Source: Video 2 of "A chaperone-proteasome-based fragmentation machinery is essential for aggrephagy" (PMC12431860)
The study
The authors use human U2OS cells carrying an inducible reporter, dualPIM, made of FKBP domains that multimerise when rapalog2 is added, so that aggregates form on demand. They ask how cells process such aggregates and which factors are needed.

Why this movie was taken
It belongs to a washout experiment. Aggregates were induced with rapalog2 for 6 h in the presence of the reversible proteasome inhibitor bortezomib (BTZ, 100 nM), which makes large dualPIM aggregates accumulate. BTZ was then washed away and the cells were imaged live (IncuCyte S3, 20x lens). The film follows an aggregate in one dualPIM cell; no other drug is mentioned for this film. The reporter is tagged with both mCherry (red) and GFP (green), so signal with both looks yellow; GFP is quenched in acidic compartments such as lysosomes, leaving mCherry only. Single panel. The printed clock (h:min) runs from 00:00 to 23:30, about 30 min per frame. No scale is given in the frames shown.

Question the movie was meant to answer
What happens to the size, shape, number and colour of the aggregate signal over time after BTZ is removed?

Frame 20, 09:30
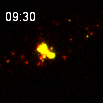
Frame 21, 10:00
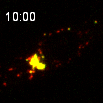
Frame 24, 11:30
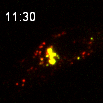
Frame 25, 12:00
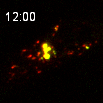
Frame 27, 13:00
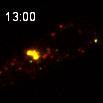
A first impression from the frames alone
Most bulk is lost from one connected body before clean fission and without a matching rise in lysosomal signal. Frames and earlier measurements: after hours of reshaping with a roughly level area, the bright dual-tagged area falls by about 70% between 09:00 and 14:00 while the aggregate stays essentially one body. mCherry-dominant signal rises only modestly then and more than doubles later, from 16:30 to 20:00. Inference: clearance may have two stages, first extraction or dissolution from an intact body (proteasomal degradation, re-solubilisation or sub-resolution pieces), then autophagy of remnants. The long lag fits slow bortezomib dissociation. Fragmentation followed by autophagy alone does not readily explain this order. Alternatives: lysosomal turnover keeps mCherry low at first, or compaction and saturation exaggerate the area loss.

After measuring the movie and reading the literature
One protein clump shrinks; destination remains uncertain
In the one cell filmed, a protein clump loses about two thirds of its visible area in five hours while still mostly one body, but the picture is overexposed and red signal elsewhere rises during the first half of the loss, so the film does not establish a separate breakdown step before autophagy.

The tests that would settle this claim cannot be run on the film: the aggregate is overexposed in both channels, and there is one washout film of one cell. One test I could run also went against my own preferred reading.

What is seen, in 1 of 1 washout cell: after hours of reshaping, the bright green area falls 64% between 09:00 and 14:00 and the largest body 68%. It is still mostly one body; a second large one first separates at 14:30. Green satellites sit close by in 10 of 11 frames of that window, but in 16 of 18 earlier frames too. The authors mark fragmentation at 9-12 h in the same film.

The first reader proposed an early loss unmatched by lysosomal signal, and from it a separate non-autophagic stage. The mismatch is not established. In clipped units, red signal outside the body gains 0.47 to 0.87 of what the body loses from 09:00 to 11:30, nothing from 11:30 to 14:00, and 1.45 to 2.06 times the loss from 18:30 to 20:30; over 09:00-20:30 the ratio is 0.77 to 1.02. But this match is not proof of transfer. Outside red also changed by up to 11.2k in an early window without body loss, against 14.1k in the window at issue, and dual-tagged material outside the body barely rose while the body lost most of its green. A small rise of diffuse signal cannot be excluded. Tests for compaction were not decisive.

The cause is untested in this cell. The paper's populations lean towards shedding followed by autophagy. Bafilomycin at washout leaves fragments small. In 14 FIP200-knockout cells puncta number roughly doubles as plotted area roughly halves, consistent with conserved material if area is per punctum. Knockdown of 20S subunits does not block degradation. Against a simple story, the higher p97-inhibitor dose roughly halves the degradation rate, and the authors leave a partial 20S role open.

HeLa Video 1 shows pieces turning red without prior bulk loss, but is no equivalent control.

The nearest independent paper opened, PMC12059050, already describes break-up and then aggrephagy after bortezomib washout. What remains new is a frame-by-frame account of one clipped aggregate with an unexplained 11:30-14:00 deficit.

Verdict: size loss confirmed, unmatched loss not established, two-stage interpretation not supported. Gradual shedding into lysosomes is the likeliest reading (about 60%, inferred); a separate early stage as main cause about 15%.

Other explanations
1. Proteasomal degradation or re-solubilisation before autophagy (the reader's): about 15% as main cause. For: 11:30-14:00 deficit; visible fragments too few; diffuse signal not excluded. Against, in populations without BTZ washout: 20S knockdown does not block dualPIM degradation or much alter puncta size. p97: NMS-873 leaves puncta size about unchanged but 2.5 uM roughly halves the degradation rate (p = 0.049), so 'no p97 role' would be too strong. 20S knockdown leaves residual activity and the authors do not exclude a partial 20S role.
2. Compaction plus saturation: about 15%. For: the authors propose compaction; late outside gain 1.45-2.06 times visible body loss. Against: no edge steepening, a weak test.
3. Focus or bleaching as main cause: about 10%. Against: both channels fall while outside red rises in the first half; edge slope steady. It could shape the late red rise. New TTC-driven expression could too; untested.
Lag from slow bortezomib release: untested here. In HeLa, proteasome activity was fully restored by 15 h after washout.

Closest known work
Nearest opened: PMC12431860 (source): same film, fragmentation then lysosomal delivery. Nearest independent, opened by passages: PMC12059050, Btz washout in HeLa, aggresomes of endogenous proteins break up by p97/Hsp70 and fragments go to TAX1BP1 aggrephagy; some clients are proteasomal. Same: break-up before autophagy. Differs: p97 dependence, cargo, timing. PMC13286942 (review, opened by passages): stepwise aggrephagy. PMC8520732 (opened by passages): live mKeima-PIM; no bulk loss from a large inclusion in the passages returned. Abstract only: PMC6381791 (26S fragments tau fibrils), PMC5003816 (UBQLN2, proteasomal aggregate clearance without autophagy), PMC6185936 (PIM assay). Left as new: only the per-frame size and red-signal account of one clipped aggregate, including an unexplained deficit at 11:30-14:00.

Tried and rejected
Edge-slope and contour-spacing estimates of hidden brightness and censored deconvolution: not decisive. Largest component as the mask for 'outside': label flips after 16:30, replaced by all bright bodies of at least 8 px in 24 settings. Satellite count as proof of increased shedding: rejected, same rate before the loss. My earlier statements that diffuse green does not rise and that p97 inhibition has little effect: withdrawn. Peer review text search: no text layer.

